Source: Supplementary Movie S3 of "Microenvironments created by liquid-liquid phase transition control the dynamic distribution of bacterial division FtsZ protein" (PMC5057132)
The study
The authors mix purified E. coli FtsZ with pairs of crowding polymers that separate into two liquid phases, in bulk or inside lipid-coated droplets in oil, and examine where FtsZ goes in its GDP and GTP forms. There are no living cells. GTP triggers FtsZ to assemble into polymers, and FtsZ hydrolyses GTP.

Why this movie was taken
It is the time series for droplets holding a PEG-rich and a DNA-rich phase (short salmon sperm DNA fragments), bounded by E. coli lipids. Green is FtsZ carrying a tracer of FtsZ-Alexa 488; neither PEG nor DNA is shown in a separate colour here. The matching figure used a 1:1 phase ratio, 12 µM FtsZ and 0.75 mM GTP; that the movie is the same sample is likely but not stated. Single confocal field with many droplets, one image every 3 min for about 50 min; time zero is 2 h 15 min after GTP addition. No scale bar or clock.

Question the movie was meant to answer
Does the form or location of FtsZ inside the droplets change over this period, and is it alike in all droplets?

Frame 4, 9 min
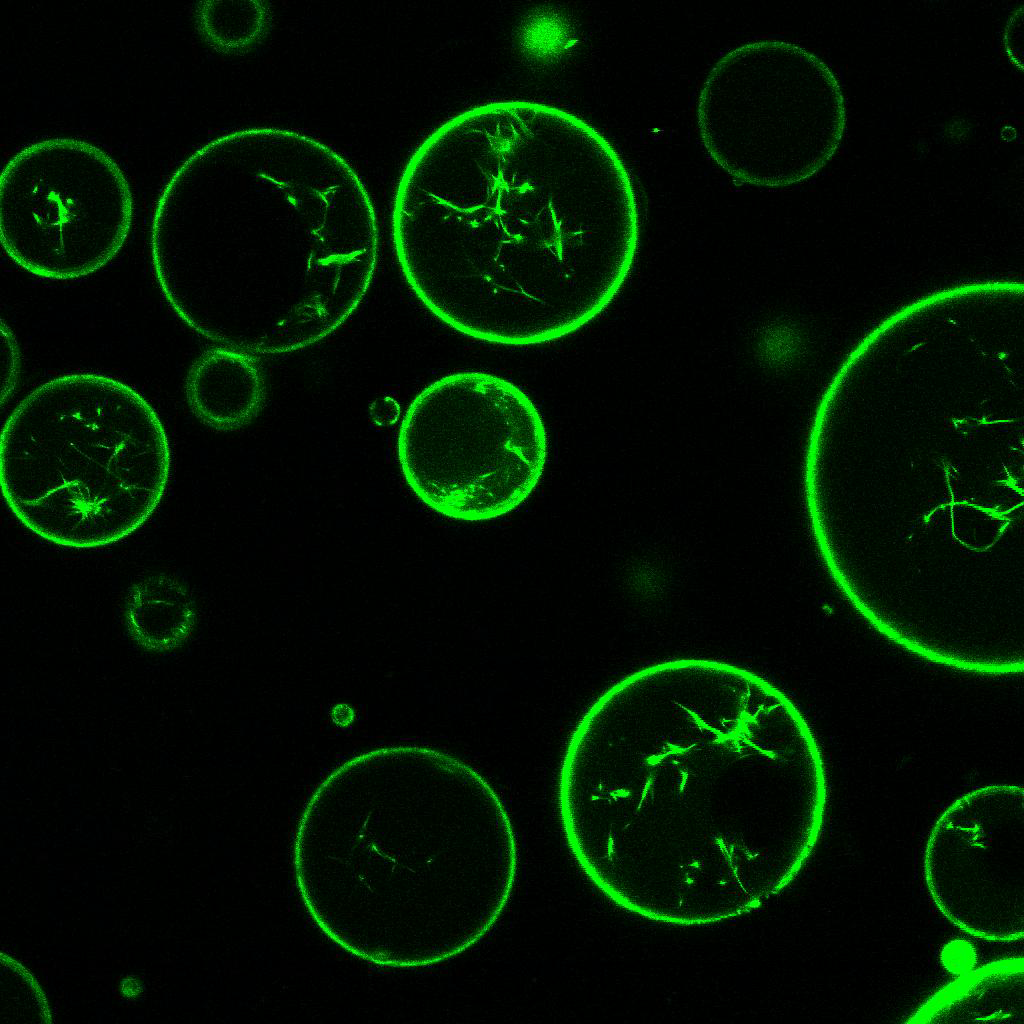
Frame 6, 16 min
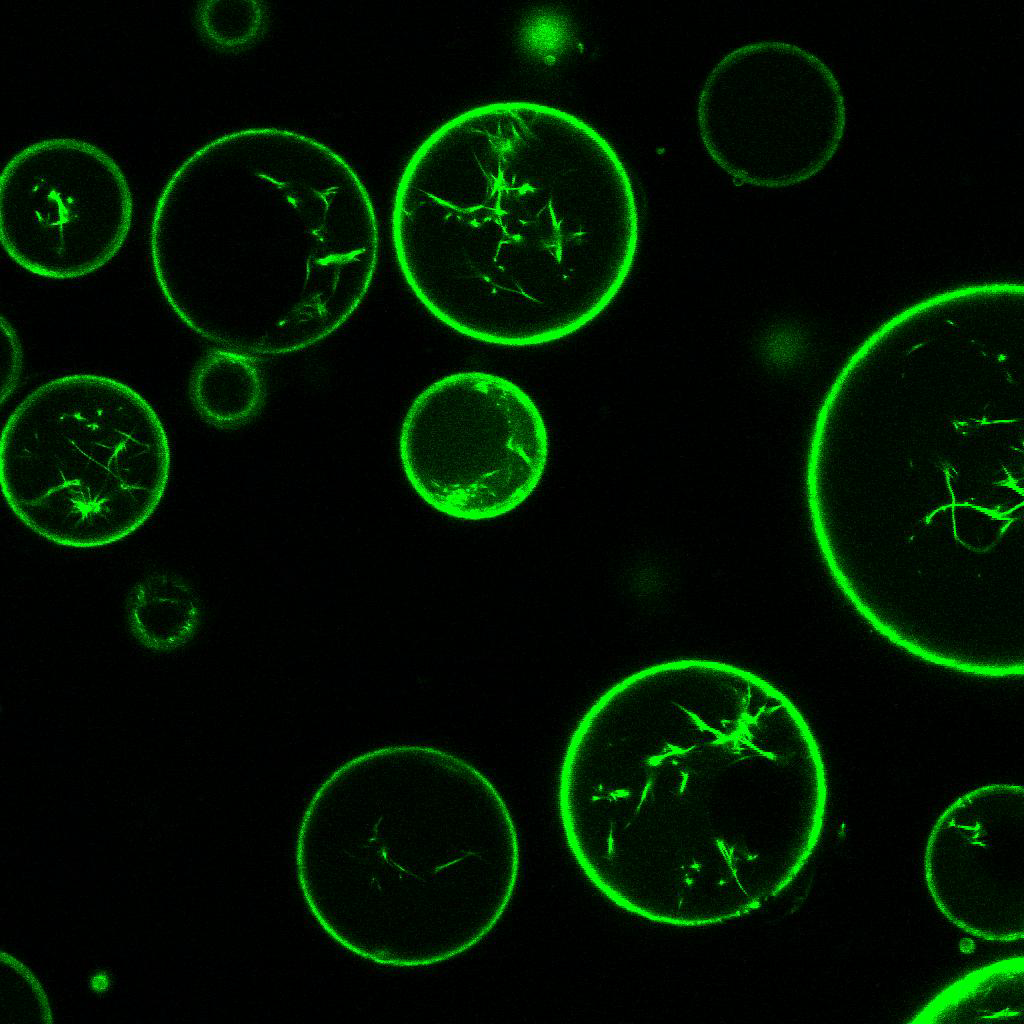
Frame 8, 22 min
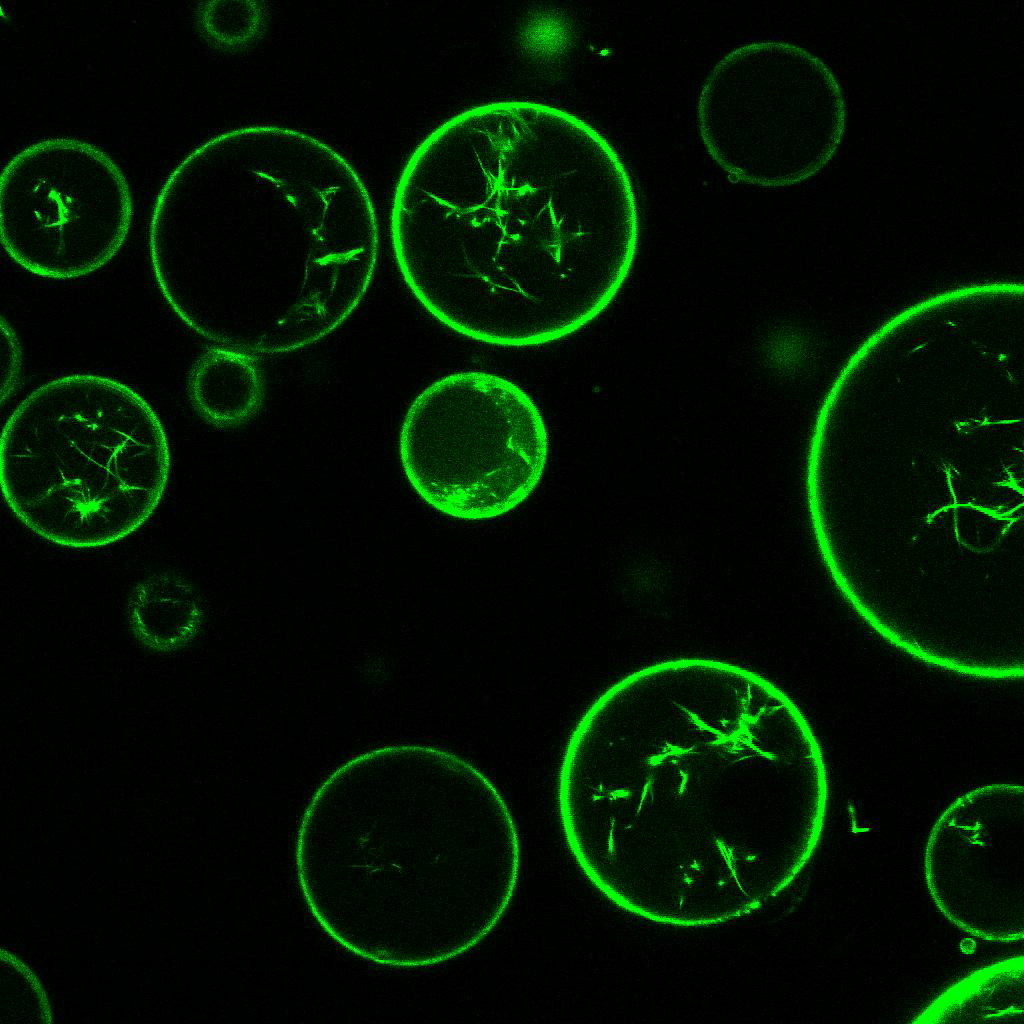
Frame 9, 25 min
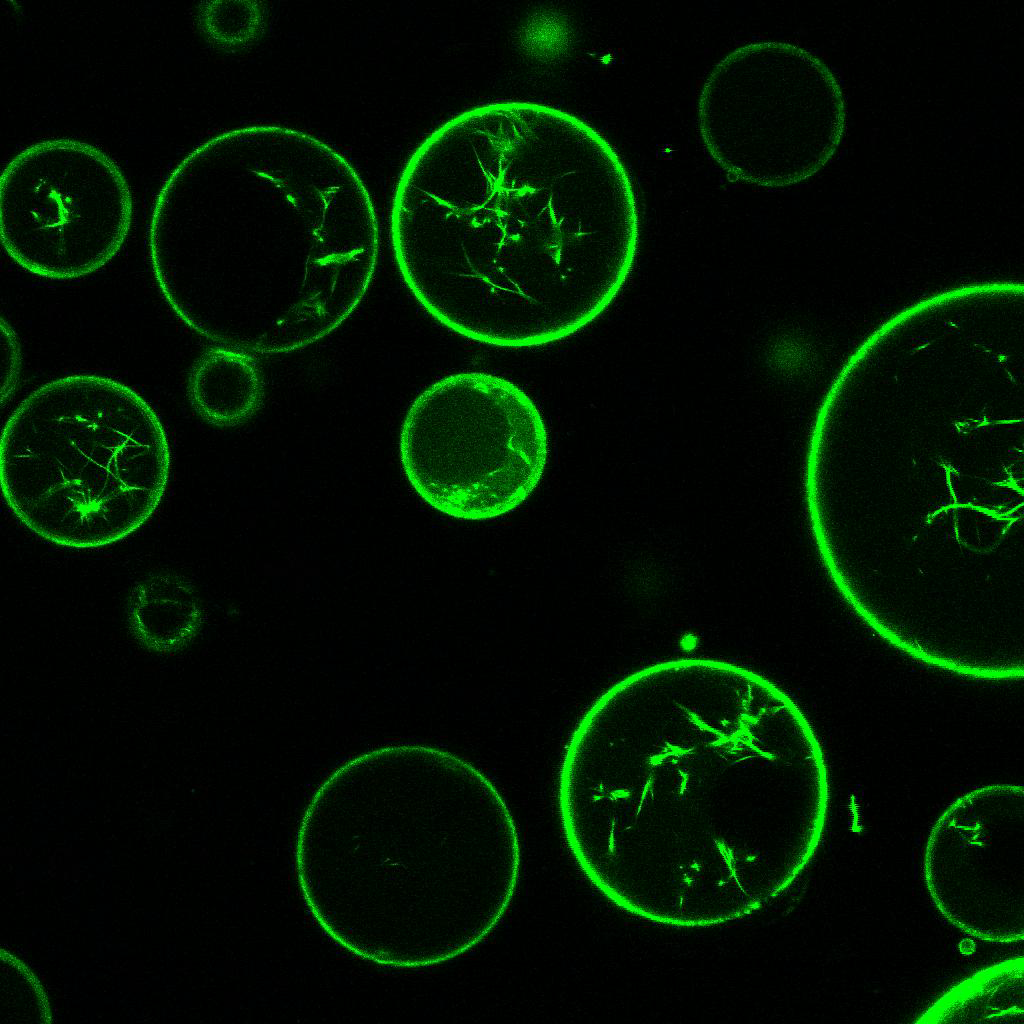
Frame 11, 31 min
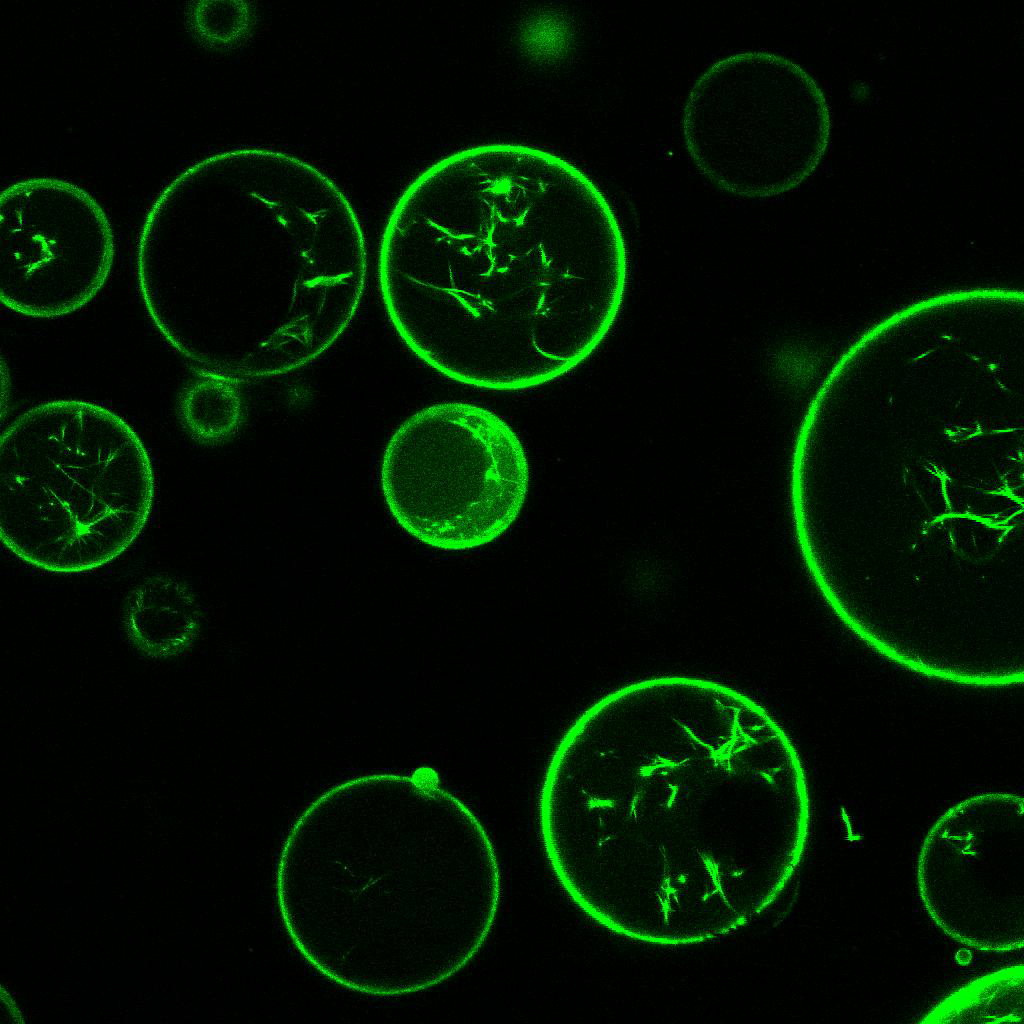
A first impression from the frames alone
FtsZ's phase preference holds while diffuse FtsZ rises fourfold and bundles dissolve. The notes' measurements put diffuse FtsZ at about four times its starting level in both phases, while the crescent stays 2.1 to 2.4 times as bright as the dim phase. A constant ratio is expected if released FtsZ equilibrates quickly and partitions nearly ideally, as dimers or small oligomers would. If assembly drove the preference, the ratio should fall as bundles vanish. Inference: the phase preference is a property of unbundled FtsZ, and bundles form in the phase it already prefers.

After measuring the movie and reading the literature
Released FtsZ splits between phases at constant ratio
In the one droplet where FtsZ bundles dissolve on camera, the freed protein rises about 3.5-fold in both liquid phases from 9 min on while staying roughly twice as bright in the DNA phase, much as the paper already shows for FtsZ that never assembled.

Two tests that the claim needs cannot be run here: a second dissolving PEG/DNA droplet, and the nucleotide state or size of the freed protein. A third came out against the wider claim: droplets that keep their bundles do not share the ratio.

FtsZ bundles break down when GTP is used up. In one small PEG/DNA droplet this happens on camera. From frame 4 to 17, bundle-poor FtsZ in the crescent rises from 46 to 162 counts and the dim phase from 23 to 80, each 3.5-fold. The ratio stays at 2.00-2.12 by a strict measure and 2.28-2.50 by a looser one, and neither pixel choice nor background removes the constancy. Pixels that include bundles do drift, so a change could have been seen. Frames 1-3 are slightly lower and a fit to the last four frames has an offset.

The obvious worry is that the dim phase only glows with light from the bright shell. Some does leak: there is a 20% edge rise at frame 7, and the PEG column dims going up through Movie S4. But the crescent dims in step, with a ratio of 2.28-2.47 in 7 of 7 planes, a blur model cannot reach the measured level, and one neighbour's PEG is nearly black.

The simplest inference is that released GDP-FtsZ equilibrates quickly and partitions with a constant coefficient. The control requested by the first reader is in the supplement: FtsZ-GDP alone in an encapsulated PEG/DNA droplet gives about 2.4:1 by eye (Fig S7c). The paper also reports a nearly concentration-independent coefficient (Figs 3, S5) and start/end profiles of what appears to be this droplet (Fig 7b). Two dissolving PEG/dextran droplets in Movie S1 give about 1.2-1.4:1, with a mild fall. So the result is sound but largely expected; only the frame-by-frame constancy, in one droplet, is added.

The wider claim, that preference belongs to unbundled FtsZ regardless of assembly, is not supported. In 2 of 2 bundle-keeping droplets the diffuse ratio is about 6 and above 10. GTP-state FtsZ may be excluded more strongly, or these larger droplets may differ in composition or optics; the movie cannot say.

The image coefficient (about 0.45) is also several times the plate-reader value (about 0.1), and the paper's own GDP image shows the same mismatch, so image ratios should not be read as true concentrations. A calibrated two-colour series over many droplets would settle this.

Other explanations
1. Dim-phase signal is blur from the FtsZ-rich shell, which would also give a fixed ratio. For: DNA phase lies under the PEG sphere (S4); a 20% edge rise at frame 7; PEG column falls 93 to 70.6 going up. Against: crescent falls in step, flat profile at frame 17, no outside haze, nearly black PEG in TL, model falls short. Refraction at the oil boundary was not modelled. Likelihood 0.07 as main cause; a minor share is likely.

2. PEG-Alexa 647 bleed-through. Against: 4.6x rise; TL PEG near background. Likelihood 0.02.

3. Assembly adds to the preference. The version in which the bundle-free ratio falls as bundles vanish fails in this droplet from frame 4 (1 of 1). The version in which unbundled GTP-state filaments are held out of PEG more strongly stays open. For: TL and BR (2 of 2); Fig 3 GTP points lie below GDP points by eye, and S5 has 5-8% FtsZ-GTP in PEG against about 6-16% for GDP in Fig 5b. Against: error bars overlap; in S5 the DNA share is a difference, so it includes bundles; the small droplet already shows 1.8-2.6 at frame 1 with bundles present. Likelihood 0.3.

4. Droplets differ in composition, PEG volume or size (both bundle-keepers are larger). PEG channel absent, so not testable. Likelihood 0.4 as cause of the between-droplet difference.

5. Free dye or fragments. No evidence either way. Likelihood 0.03.

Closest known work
Nearest: PMC5057132 (source, opened). Same system; already gives FtsZ-GDP preference for DNA over PEG, concentration-independent K, and start/end profiles of what appears to be this droplet. Left as new: the frame-by-frame constancy in one droplet, and the stronger diffuse ratio in two bundle-keeping droplets.
PMC9670838 (opened, passages): FtsZ enters SlmA-DNA condensates only in its GDP form, including after GTP exhaustion; state-dependent, but condensates rather than PEG/DNA phases and no ratio followed in time.
PMC9974302, PMC7408505, PMC6403220 (not opened, abstracts in search only): FtsZ condensate/polymer switching; general protein partitioning and transfer in two-phase systems.

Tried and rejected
Crescent mean and median as diffuse measure: bundles inflate them early. Tracking lost TR in frames 4-10 and TL at frame 15, so TR was dropped and the TL/BR series is frames 1-14 plus hand-placed frames 1 and 17 (the a check script stopped at frame 15). Hand-placed BR frame 17 gives about 4.2, the lowest value. TL ratio is unstable because its PEG is within noise of oil, so only 'above 10' is kept. Blur as main source: rejected. S4 plateau claim: narrowed, since a fixed column declines. Other dissolved two-phase droplets in S4: none clear enough. Fig S7c, Fig 3 and S5 read by eye, not digitised.

